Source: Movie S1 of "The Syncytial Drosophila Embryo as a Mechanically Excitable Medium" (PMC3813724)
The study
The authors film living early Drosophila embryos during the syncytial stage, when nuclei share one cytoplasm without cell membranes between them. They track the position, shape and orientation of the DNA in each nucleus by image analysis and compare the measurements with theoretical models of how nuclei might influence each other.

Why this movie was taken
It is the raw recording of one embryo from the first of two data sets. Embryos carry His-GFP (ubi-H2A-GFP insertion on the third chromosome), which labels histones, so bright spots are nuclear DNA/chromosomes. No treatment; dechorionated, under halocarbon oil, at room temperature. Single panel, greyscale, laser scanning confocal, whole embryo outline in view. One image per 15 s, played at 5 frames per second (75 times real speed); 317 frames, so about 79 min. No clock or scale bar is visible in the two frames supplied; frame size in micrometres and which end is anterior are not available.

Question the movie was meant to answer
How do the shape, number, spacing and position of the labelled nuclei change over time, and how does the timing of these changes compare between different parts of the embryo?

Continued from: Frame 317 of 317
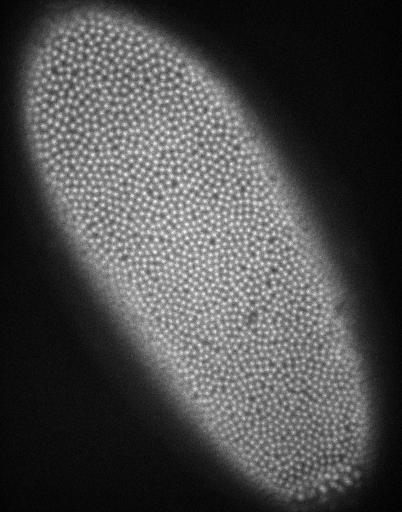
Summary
Nuclei in this syncytial embryo divide on clocks coupled through their shared cytoplasm, probably by spreading Cdk1 activity followed by APC/C activation. His-GFP shows four mitoses, probably 10 to 13. Central anaphases fell at about 0.5, 12 and 27.5 min; the fourth mitosis split at the upper end at about 47.5 min, mid-embryo at about 49 and on the flanks by about 53.

In each, chromatin condensed into plates, sisters separated within 15 to 30 s per nucleus, and daughters spread and decondensed. The first three waves ran from both ends inward; the fourth started in two patches inside the visible margin and reached the flanks last. After every division the nuclear sheet was displaced away from the last-dividing region, then partly or fully returned over the next minutes. Between divisions, nuclei swelled, probably as they replicated DNA and imported histone. From 53 to 79 min no nucleus in the main array visibly divided, fitting cycle 14, when Cdk1 is inhibited in other work.

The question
The movie answers this clearly for sequence, regional timing and movement; distances are in nuclear spacings because there is no scale. Nuclei change from round interphase spots (frame 22) to compact plates or rods and then small paired dots (frames 1 and 4). Away from the rim, about 240, 430, 780 and 1,600 nuclei are visible in successive interphases, and spacing shrinks to less than half. In the second and third mitoses the two ends split nearly together and the middle about 1.5 min later; in the fourth the upper end leads the lower by about 40 s and the flanks trail (frames 182 to 203). In the last three mitoses, each region along the midline splits about 2.5 min after condensing. Cycles lengthen from about 12 to 15 to 21 min, then exceed 31 min. The embryo's far side remains unseen.

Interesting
First, nuclei swing out and back. In the first three mitoses both halves moved toward their own poles, by more than a spacing in the second and third, then back (frames 51 to 67, 113 to 130). In the fourth, late flanks instead squeezed nuclei inward by up to two spacings and about half of that relaxed (frames 203 to 254). Late spindles probably push, with cortical actin shaping the return; other work links the return to Dia (PMC8627554). The movement is well supported, the force is not seen. Blocking spindle elongation, or removing Dia, would separate the strokes.

Second, the lead of one end is new in the fourth mitosis (frame 193). Sparser upper nuclei may finish replication sooner, but they were already sparser when the ends were level, so density alone is a weak explanation. A Cdk1/Chk1 activity sensor, with and without Chk1 loss, would test it.

Third, gaps near fading, probably failing, nuclei survive a whole interphase and a division (frames 141, 214) but shrink to ordinary openings as the crowded sheet relaxes (frames 254, 294). A fixed dark surface mark can be mistaken for one. Sinking is only moderately supported; deep imaging with centrosome labels, or laser-removing single nuclei, would test it.

